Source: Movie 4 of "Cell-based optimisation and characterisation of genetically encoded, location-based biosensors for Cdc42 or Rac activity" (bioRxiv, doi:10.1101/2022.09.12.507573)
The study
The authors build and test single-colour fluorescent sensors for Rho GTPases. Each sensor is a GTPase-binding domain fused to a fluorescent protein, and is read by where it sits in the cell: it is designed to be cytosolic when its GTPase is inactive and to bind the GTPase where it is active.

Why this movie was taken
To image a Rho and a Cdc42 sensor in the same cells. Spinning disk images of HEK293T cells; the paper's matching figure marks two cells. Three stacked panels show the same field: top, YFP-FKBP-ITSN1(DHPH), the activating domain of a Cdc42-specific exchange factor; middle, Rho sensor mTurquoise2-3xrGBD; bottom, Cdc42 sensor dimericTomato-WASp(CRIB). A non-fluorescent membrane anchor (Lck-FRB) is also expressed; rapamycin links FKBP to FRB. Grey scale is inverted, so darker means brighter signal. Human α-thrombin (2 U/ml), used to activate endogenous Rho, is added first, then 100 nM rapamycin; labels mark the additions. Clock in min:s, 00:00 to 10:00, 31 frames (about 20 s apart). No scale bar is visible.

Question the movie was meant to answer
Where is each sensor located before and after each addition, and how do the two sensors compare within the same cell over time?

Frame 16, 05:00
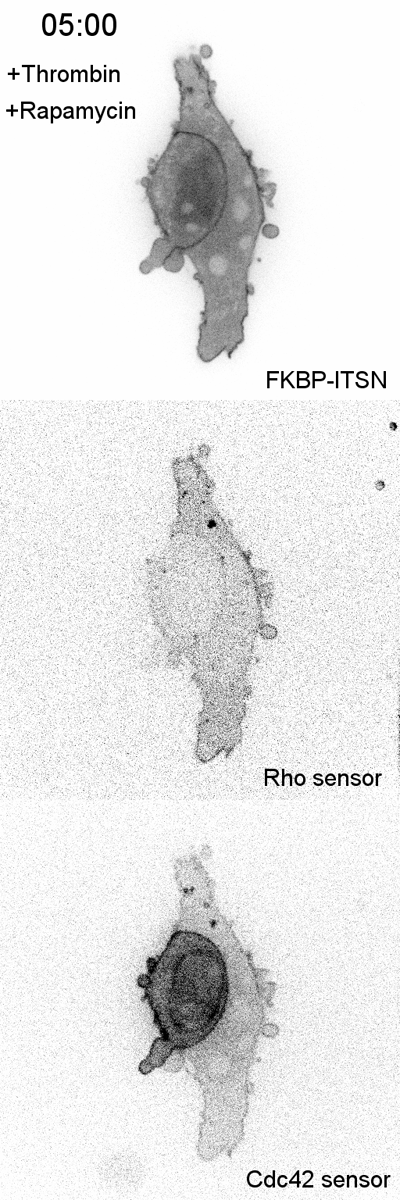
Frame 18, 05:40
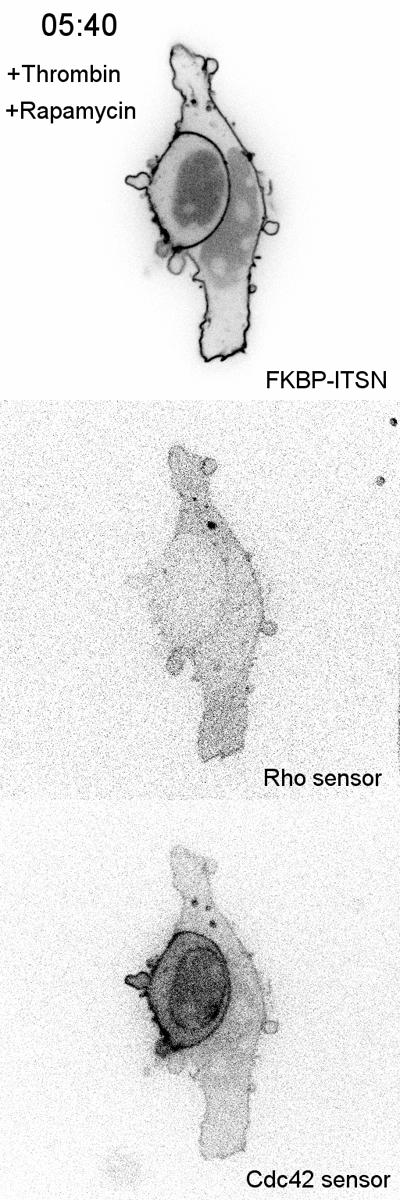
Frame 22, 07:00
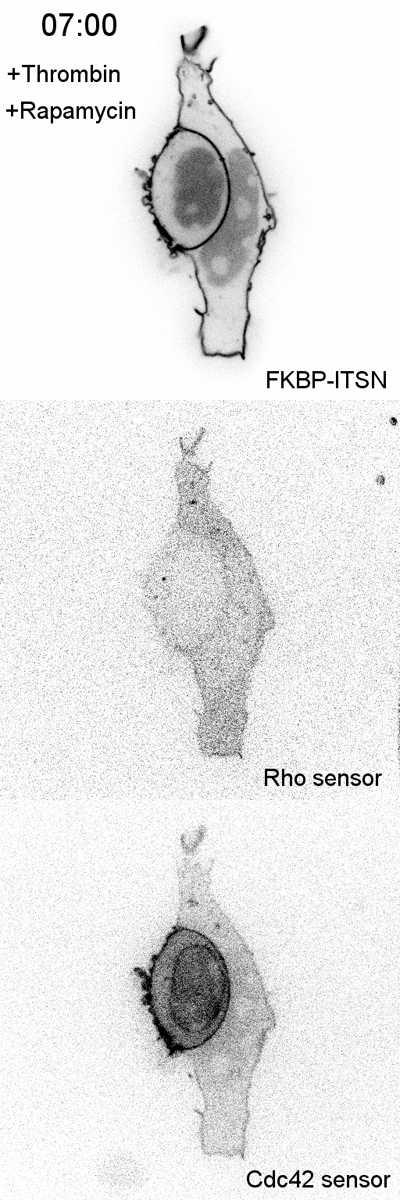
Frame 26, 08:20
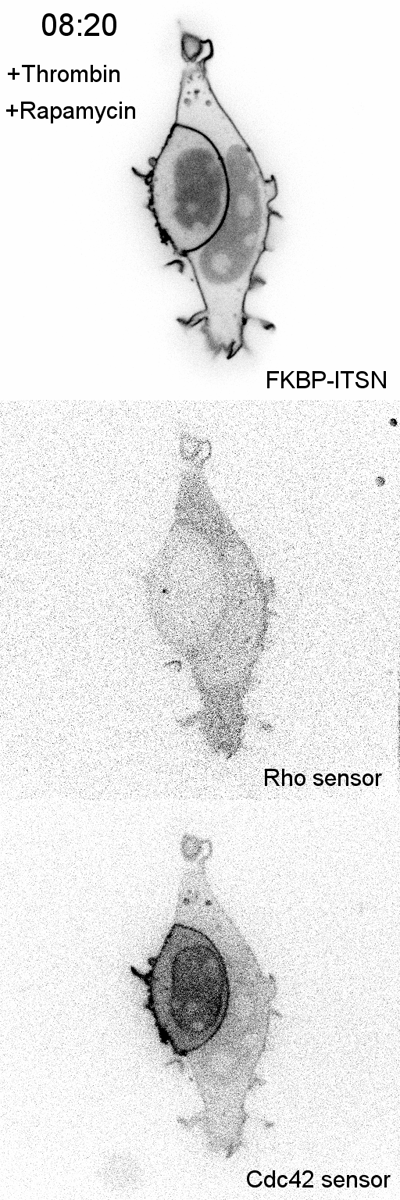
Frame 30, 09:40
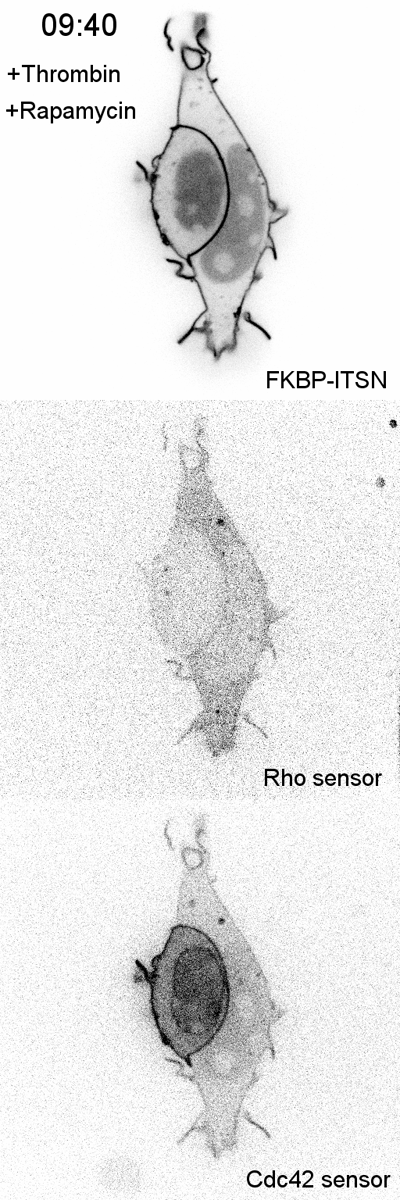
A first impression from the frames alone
Rho sensor leaves the membrane as the Cdc42 activator arrives. Seen: the Rho sensor outlines the cell from 02:00 to about 05:00. The outline then weakens and the cytoplasm refills by 05:40, just as FKBP-ITSN1 coats the membrane, and the sensor stays cytosolic to 10:00. Inference: Cdc42 or its effectors may oppose Rho-GTP. Alternatives are thrombin desensitisation, or recruited DHPH crowding or altering the membrane. One cell with sequential additions cannot separate these. The match in time is unusual because a drop from desensitisation need not coincide with recruitment.

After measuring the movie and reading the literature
Rho sensor leaves membrane as Cdc42 activator arrives
In one cell measured here, thrombin pulls a Rho sensor to the cell edge and the sensor returns to the cell interior over one to two minutes around the time a Cdc42 activator is forced onto the membrane; the source paper already states and plots this, and no control shows that the activator is the cause.

The cause cannot be assigned: the needed controls (thrombin alone, rapamycin with a dead or absent activator, varied delays) do not appear in the parts of the paper read, and cannot be run from the movies.

What is seen is one cell. Thrombin draws the Rho sensor onto the border of the elongated cell in 6 of 7 edge segments; after rapamycin brings ITSN1(DHPH) to the membrane, 5 of 7 clearly lose it. At the lower end the edge-to-cytosol ratio goes 0.95, 1.34, then 1.19, 1.03 and 0.92, while the Cdc42 sensor rises by the same measure. Deep cytosolic Rho signal falls from 77 to 53 until 04:40, then climbs. Total Rho-sensor light stays within about 1%, so the sensor is redistributed, not bleached or quenched.

Several measurements go against the first reader. Only about a third of the lost cytosolic signal is back by 05:40-06:00, and the tip still shows an outline then. Later refilling is shared by the Cdc42 sensor and YFP, so it partly reflects cell shape. The tight match in time is fragile: a YFP-drawn outline expands when YFP coats the membrane and makes a false one-frame collapse; a self-aligned edge declines gradually, and along the sides it was declining before rapamycin. The fitted cytosolic turn, 3.9-4.7 min, precedes visible recruitment at 05:00. The rounded neighbour shows no thrombin response and is unusable.

Cdc42 opposing Rho is plausible: in HEK293T cells active Rac blocks thrombin-induced Rho-GTP, apparently through Pak. But a related sensor returns to baseline about six minutes after thrombin alone in endothelial cells, and rapamycin was added inside that window in both cells that show the drop. Sequestration of Rho-GTP by a recruited PH domain is known for another exchange factor. I give the activator about 45% as a substantial cause and unaided decay about 40% (inference).

The source paper says this in words and plots this same cell in Fig. 7B, a second, slower cell in Fig. S5D,E and a nearly flat neighbour in Fig. S5C: 2 of 3 cells. Its published version, PMC10234108, the nearest paper opened, calls the activities mutually exclusive. By caption no other movie carries a Rho sensor. The direction is confirmed in one cell, the timing is weaker than claimed, and the finding is not new. What is left is a caution: how the edge is drawn affects the apparent abruptness. Whether the authors' hand-drawn regions were affected is unknown.

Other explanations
(a) Thrombin response ending on its own, about 40%. For: a related rGBD sensor returns to baseline about 6 min after thrombin in endothelial cells, comparable with this time course; turn before recruitment and side-edge decline before rapamycin. Against: slope reversal close to rapamycin; lower-left and tip edges still rising until then (+0.12 and +0.16/min); Fig. S5E turns at its addition, though delays were similar (about 200 and 130 s).
(b) Recruited DHPH sequestering Rho-GTP or altering/crowding the membrane, about 10%. For: PH sequestration of RhoA-GTP is documented for PRG. Against: different GEF; nothing found for ITSN1; untested.
(c) FRET to YFP, bleaching or focus as the whole cause, about 3%. Against: total Rho signal changes about 1%, cytosol rises, sharpness does not drop.
(d) Edge-drawing shift: for, it inflates abruptness; against, it does not explain the cytosolic rise.
(e) Shape/thickness change: for, explains part of the late refilling and part of the lower-left thrombin rise; against, the first minute, when the other channels fall.
(Probabilities for a-c are for the main cause; the remainder is unknown.)

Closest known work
Nearest: PMC10234108 (opened; published version of the source): same cell, same observation and inference; nothing new is left except the cautions on timing and edge drawing.
PMC1769496 (opened): active Rac inhibits thrombin-induced Rho in HEK293T, Pak1 binds/phosphorylates p115-RhoGEF. Same cell line, agonist and direction; Rac not Cdc42, pull-downs, not acute.
PMC8445605 (opened): related rGBD sensor response to thrombin decays in about 6 min with no Cdc42 manipulation; endothelial cells, TIRF.
PMC12113259 (opened): recruited PRG DHPH lowers RhoA signal by PH sequestration while activating Cdc42; different GEF.
PMC10393062 (opened): same group's OptoITSN activates Cdc42; crosstalk flagged; no Rho sensor with OptoITSN in the passages read.
PMC12984664 (search snippet only, not opened): MRCK-alpha suppresses GEF-H1/RhoA. Benink and Bement 2005 and Graessl 2017 were seen only as citations.

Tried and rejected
YFP-threshold edge bands: rejected for timing, because the outline grows when YFP coats the membrane and the Cdc42-sensor ratio falsely falls too. Rho+Cdc42 sensor mask: failed on dim borders. Rho-self-aligned profiles: no step seen; may absorb part of a membrane peak, and the Cdc42 sensor still rises in them, so the measure works. Template unmixing: about 0.7, 0.4, 0.2 at the lower end, but negative late and the script stopped before other zones. FRET, bleaching, duplicate frames and focus tested, rejected as main cause. Cell 1: not usable. Whole-field YFP totals include the text label and were not used. Movie 1: no Rho sensor. An earlier draft contained a malformed paper id; it has been removed.

